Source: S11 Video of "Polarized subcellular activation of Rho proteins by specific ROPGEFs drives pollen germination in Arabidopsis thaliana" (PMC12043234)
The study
ROPGEFs (GEFs) switch on ROP GTPases, which are involved in polar cell growth. The authors film tagged GEFs in living pollen germinating in vitro, and use mutants and altered proteins to ask what individual GEFs, and parts of them, do in pollen germination.

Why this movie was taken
It belongs to a set testing how the variable end regions of GEFs affect where the protein sits. The filmed construct, mCit-GEF12GEF9C, is GEF12 with its C-terminal domain replaced by that of GEF9, tagged with mCitrine and driven by a GEF12 promoter fragment in wild-type (Col-0) plants. Yellow shows where this fusion protein is; there is no other marker. Pollen grains lie on solid germination medium with 24-epibrassinolide and are imaged by confocal microscopy. Single panel, one frame every 30 s, 41 frames. The printed clock runs from -15.0 to 5.0 min; its zero is a reference point the authors chose from the recording. Scale bar 10 µm.

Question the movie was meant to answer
How is the domain-swapped protein distributed in the pollen grain, and does its distribution change over time, and if so when and where?

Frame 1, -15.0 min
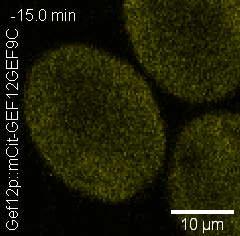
Each grain is a single vegetative cell that carries two sperm cells inside a tough wall. To germinate, it has to choose one patch of plasma membrane and direct secretion and wall loosening there, so that a tube can push out. ROP GTPases mark such patches. ROPGEFs activate them by swapping GDP for GTP through the catalytic PRONE domain, while the variable ends are thought to govern autoinhibition and binding to partners; in other work, GEF12's own C-terminus binds the pollen receptor kinase PRK2 (PMC3871813). That tail is the part replaced here. The chimera joins the GEF12 body to the GEF9 C-terminus, so the movie asks whether the new tail is enough to bring the protein to a membrane site, and when.

At this point the grain has not polarised the fusion protein at the membrane. mCitrine fills the cytoplasm diffusely, with no rim or cap at the cell edge, and no tube has emerged. The signal is weaker in the interior, probably where the vegetative nucleus, sperm cells or vacuoles exclude the protein. The lower pole holds a broad zone about 1.4 times as strong as the grain centre, which reaches several micrometres inward and so looks like dense cytoplasm rather than membrane recruitment. The two neighbouring grains look much the same, apart from a slightly stronger zone where the upper neighbour leaves the field. Most of the protein is probably soluble, and the central grain's future germination site is still unmarked.

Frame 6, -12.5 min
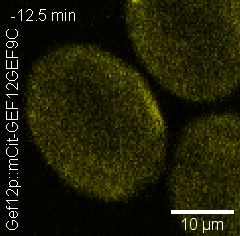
The grain has begun to break symmetry: the fusion protein is gathering at one stretch of the cell edge, on the flank facing the gap between its two neighbours. A faint, broad cortical enrichment at about -14.0 min becomes a distinct edge signal by -13.5 min, then strengthens into a crescent roughly 6 µm long. It persists and hugs the edge, unlike the earlier grainy variation, so the protein is probably binding at or just beneath the plasma membrane.

This build-up takes only a minute or two, which favours capture of existing cytoplasmic protein over new synthesis. The GEF9 tail may dock on a membrane partner such as a receptor kinase, perhaps reinforced by active ROP, but neither is labelled. Native GEFs in this wild-type grain could also have set the site. Most of the protein remains diffuse, and the grain outline shows no bulge, so polarisation here precedes any visible outgrowth.

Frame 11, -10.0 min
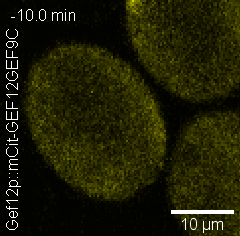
The grain keeps its polarised side, but the domain there is not fixed. The fusion protein's sharp crescent loses much of its strength within about 30 s of -12.5 min. It then remains as a weaker, broader band reaching 1-2 µm into the cytoplasm. The band's centre has also moved roughly 4 µm along the same flank in 2.5 min, steadily from the side by the upper neighbour toward the lower one, while the grain outline barely changes.

Such quick loss suggests that the protein exchanges between cortex and cytoplasm, with membrane binding that is easily reversed. In mating budding yeast, a Cdc42 polarity patch wanders along the cortex before it settles (PMC6070293), as feedback competes with inactivation and membrane traffic; a ROP patch could probably behave similarly here. A small focus shift could also dim a thin crescent, but would not by itself make it travel. There is still no bulge, so this recruitment has not yet led to visible outgrowth.

The upper neighbour has begun to polarise too: from -12.0 min it holds a compact edge accumulation about twice as strong as the rest of its cortex. It appears just as the central grain's crescent weakens, so the central loss is not a dimming of the whole field.

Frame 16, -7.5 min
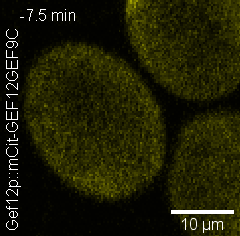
The grain is still searching: its first polarity domain goes on travelling along the cortex and then dissolves. The fusion protein band tightens a little against the membrane at -9.5 to -9.0 min, but not clearly enough to count as a new burst. It then shrinks to a small patch that by -8.0 min lies roughly 5 µm farther along the flank toward the lower pole than the -10.0 min band. By -7.5 min that patch has almost gone. Since about -14.0 min this one domain has therefore swept some 10-12 µm of cortex at close to 2 µm per minute. Such steady movement is easier to explain by protein binding at the leading side and leaving at the trailing side than by a focus shift.

With the flank cleared, the protein is most enriched in the broad zone at the lower pole. This zone has been there from the start and has changed little, so it is not a new site that captured the domain. It is diffuse and extends several micrometres inward, which fits dense cytoplasm better than membrane-bound protein. The upper neighbour keeps its compact edge accumulation meanwhile. No bulge has formed; the chimera can be recruited to the cortex, but no site in the central grain has yet held it.

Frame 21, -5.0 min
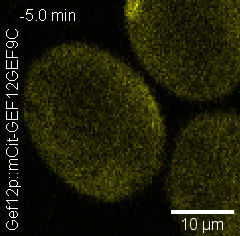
The grain has returned to its original flank and is building a second cortical domain there, rather than committing to the lower pole. The fusion protein is faintly enriched along this edge from about -7.0 min, forms a distinct crescent by -6.0 min, and is strongest around -5.5 min, 7 min after the first peak. It starts on the side nearest the upper neighbour, close to where the first domain started, and again begins to move: at -5.0 min it still spans roughly 7 µm, with its brightest part nearer the lower pole. Return to one region suggests that a landmark outlasts each episode of GEF binding, perhaps a local receptor, lipid or residual active ROP, though none is labelled.

The lower-pole zone stays broad and never sharpens at the membrane, which again favours dense cytoplasm. The upper neighbour's compact edge accumulation intensifies by about a third over this interval without dissolving. The chimera can therefore hold a focused site for at least 7 min in one grain. The central grain still shows no bulge.

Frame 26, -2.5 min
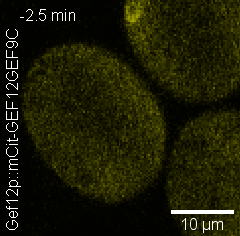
The central grain is releasing its second cortical domain, again without a bulge. The fusion protein's crescent spreads at -4.5 min and its centre moves about 4 µm toward the lower neighbour, repeating the direction of the first domain. It then lingers as a weak, broader band at that position until about -3.0 min, and is only a faint haze by -2.5 min. The two strong peaks, near -12.5 and -5.5 min, lie 7 min apart. Recurrence may reflect delayed negative feedback, such as ROP inactivation or removal of a membrane partner, although two peaks cannot establish an oscillator.

All three grains dim by 7-9% at -4.5 min, so a small focus or imaging change falls in this interval. It is not the main cause of the loss, because the upper neighbour's accumulation peaks between -5.0 and -3.5 min, straight through that step. The neighbour's domain becomes rounder from about -4.0 min, with a dimmer centre and stronger surround, extends a little along its edge toward the central grain, and by -2.5 min has lost roughly a fifth of its strength. The protein may be excluded from a vesicle-rich core there, or the domain may be cut obliquely; no emerging tube is visible. The same chimera thus lasts longer in one grain than in another, so grain state probably matters too.

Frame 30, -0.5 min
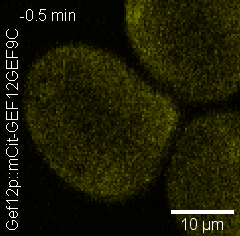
The central grain begins to germinate: its wall yields within the stretch of flank that the fusion protein's domains swept, and a blunt bulge about 2.5 µm high pushes into the gap between its neighbours. The weak cortical band left by the second domain strengthens from about -2.0 min and sharpens by -1.0 min, at the position where that domain had come to rest and while the outline is still smooth. The bulge then appears within a single 30 s interval, centred within about 1-2 µm of the sharpened band. Recruitment therefore precedes outgrowth, and the last domain position predicted the site better than the earlier, brighter crescents did.

Such an abrupt start suggests turgor pushing through a wall already weakened, probably by locally targeted secretion, rather than slow growth from zero. Protein now fills the bulge and is slightly stronger at its apex, but much of this could be cytoplasm flowing in. Whether the chimera drives this or follows native GEFs and ROPs cannot be told here.

The upper neighbour's accumulation keeps fading and loses its ring-like form by about -1.0 min. Its domain lasts longer but is also reversible, unless it has left the focal plane.

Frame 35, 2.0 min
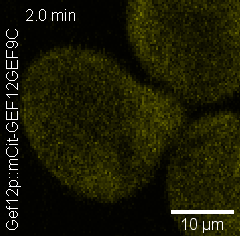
The grain now has a bulge but does not keep the fusion protein at its tip. At 0.0 min mCitrine is concentrated throughout the bulge and strongest near its leading edge, so enrichment toward the apex continues briefly after the wall yields. By 0.5 min that edge has dimmed, and the protein lies in a broad zone a few micrometres behind it, where it remains at 2.0 min. Outgrowth has therefore not stabilised the protein at the apical membrane. The dim apex may be a vesicle-rich zone that displaces cytoplasm, as in growing pollen tubes, although a bulge curving out of the focal plane could also look dim.

The bulge gains less than 1 µm, nearly all of it by 0.0 min, when it stands about 3.5 µm high, and its base broadens. This fits an abrupt yield of the wall followed by a near stop. The far side of the grain moves about 0.7 µm away from the bulge between 0.0 and 2.0 min, so some of the push is probably taken up by the grain shifting or deforming as the bulge meets its neighbours. Steady tube growth has not begun. The retained signal behind the apex is probably dense cytoplasm gathered toward the exit, rather than membrane-bound GEF. The upper neighbour's domain also fades to its cortical background, with no bulge in view.

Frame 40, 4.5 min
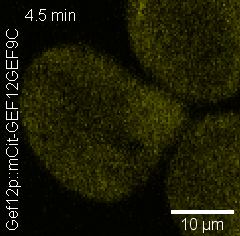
The grain has paused between opening its wall and growing a tube. The bulge gains no more than about 0.5 µm in height from 2.0 to 4.5 min, so wall yielding has not become sustained tip extension. Such a pause is normal in other work: germinating Arabidopsis pollen first forms a slowly growing bulge and switches to rapid tip growth only after many minutes (PMC4404733).

The fusion protein stays enriched in and just behind the bulge, but as a diffuse cytoplasmic zone with no sharp membrane crescent. The zone edges slightly closer to the front, yet the outermost 1-1.5 µm of the tip stays dimmer in every frame, so the dim tip is lasting. It may be a vesicle-rich region or simply the thin, curved end of the bulge. Cytoplasm is probably moving into the exit, carrying soluble protein with it. A weakly labelled region below the bulge base persists, perhaps a vacuole or nucleus that excludes the protein.

No clear cortical domain has re-formed in the 4 min since the last one was lost. The two strong peaks before germination lay 7 min apart, so a new domain may only be late. The GEF9 tail is compatible with transient recruitment before germination, but the chimera has not stayed at the tip after it.

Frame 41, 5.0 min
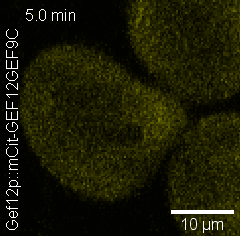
The grain ends the recording with its exit open but no tube and no re-formed GEF domain. The bulge edge moves by no more than about 0.5 µm, too little to call growth from one interval. The fusion protein remains a diffuse zone, densest 3-4 µm behind the apex, with the tip still dimmer. A vesicle-rich tip therefore remains possible, though the thin end of the bulge or a tilt out of focus could also explain it. The weakly labelled area behind the bulge base has a clearer border, which fits a vacuole or other organelle excluding cytoplasm.

Over the whole movie, the chimera is mostly cytoplasmic, but gathers reversibly, in two travelling domains and a final sharpening, along the flank that later bulges, then leaves the edge soon after outgrowth begins. The GEF9 tail on a GEF12 body is thus compatible with membrane recruitment. Whether the tail causes it needs comparison with unswapped GEF12, and whether the tip domain returns during tube growth lies beyond this recording.

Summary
A pollen grain germinates by marking one patch of plasma membrane and focusing secretion and wall loosening there. ROPGEFs, by activating ROP GTPases, are thought to help define that patch. At -15.0 min the central grain holds the GEF12-GEF9C fusion diffusely in its cytoplasm. It then recruits the protein to one flank in two travelling domains. The first forms from about -14.0 min, peaks at -12.5 min, slides some 10-12 µm toward the lower pole and is gone by -7.5 min. The second starts near the same place at -7.0 min, peaks at -5.5 min, moves the same way and fades to a haze by -2.5 min. The remaining band sharpens by -1.0 min, and the wall bulges about 2.5 µm there by -0.5 min. The protein is strongest near the leading edge at 0.0 min and leaves it by 0.5 min. From then until 5.0 min it lies in a diffuse zone behind a dimmer tip, probably dense cytoplasm, while outgrowth nearly stops. Turgor probably drove the abrupt opening. Native GEFs are present, so the chimera may report polarity rather than create it.

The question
The movie answers the distribution question clearly for one grain. The chimera is mainly cytoplasmic (-15.0 min), but gathers transiently at the cortex of the future germination flank: strongly at -13.5 to -12.5 and -6.0 to -5.0 min, as a weaker moving band in between, and almost not at all at -7.5 and -2.5 min. It strengthens again from -2.0 to 0.0 min, spanning bulge emergence, then becomes diffuse behind the apex (2.0 and 5.0 min). The upper neighbour also forms an edge accumulation, from -12.0 min. In the study's companion movies, the unswapped GEF12 grain shows no such crescent, while the GEF9 grain forms one from about -6.0 to -4.0 min, before its bulge, and then keeps a bright tip. This supports a role for the GEF9 tail, but these are single grains with different brightness. Membrane binding is only partly supported, as no membrane marker is present.

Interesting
1. The central grain builds two domains, peaking about 7 min apart, which start near the same place and travel the same way. A lasting landmark combined with delayed negative feedback could explain this. I am confident of the recurrence and the movement but not of a rhythm. Longer recordings of many grains, with membrane and active-ROP reporters, would test it.

2. The wall yields within one 30 s interval, then the bulge nearly stalls as the apical enrichment disappears. Opening the wall and sustaining tip growth may be separate steps; a slow bulging phase before rapid tip growth is known in Arabidopsis pollen (PMC4404733). The sequence is clear, but a causal link to the chimera's loss is a guess. The GEF9 grain in the companion movie keeps its bright tip yet also advances little by 5.0 min, which weakens that link. Faster, longer three-dimensional imaging with wall and vesicle markers, and with altered osmolarity, would help.

3. The upper neighbour keeps a compact domain from -12.0 min, strongest near -4.0 min, which fades to background by about 1.5 min without a visible bulge. Recruitment may therefore be insufficient for outgrowth, or the local wall may resist. My confidence is low because this grain is cropped and growth may be out of plane. Whole-grain stacks, relating domain duration and ROP activity to germination, would test it.

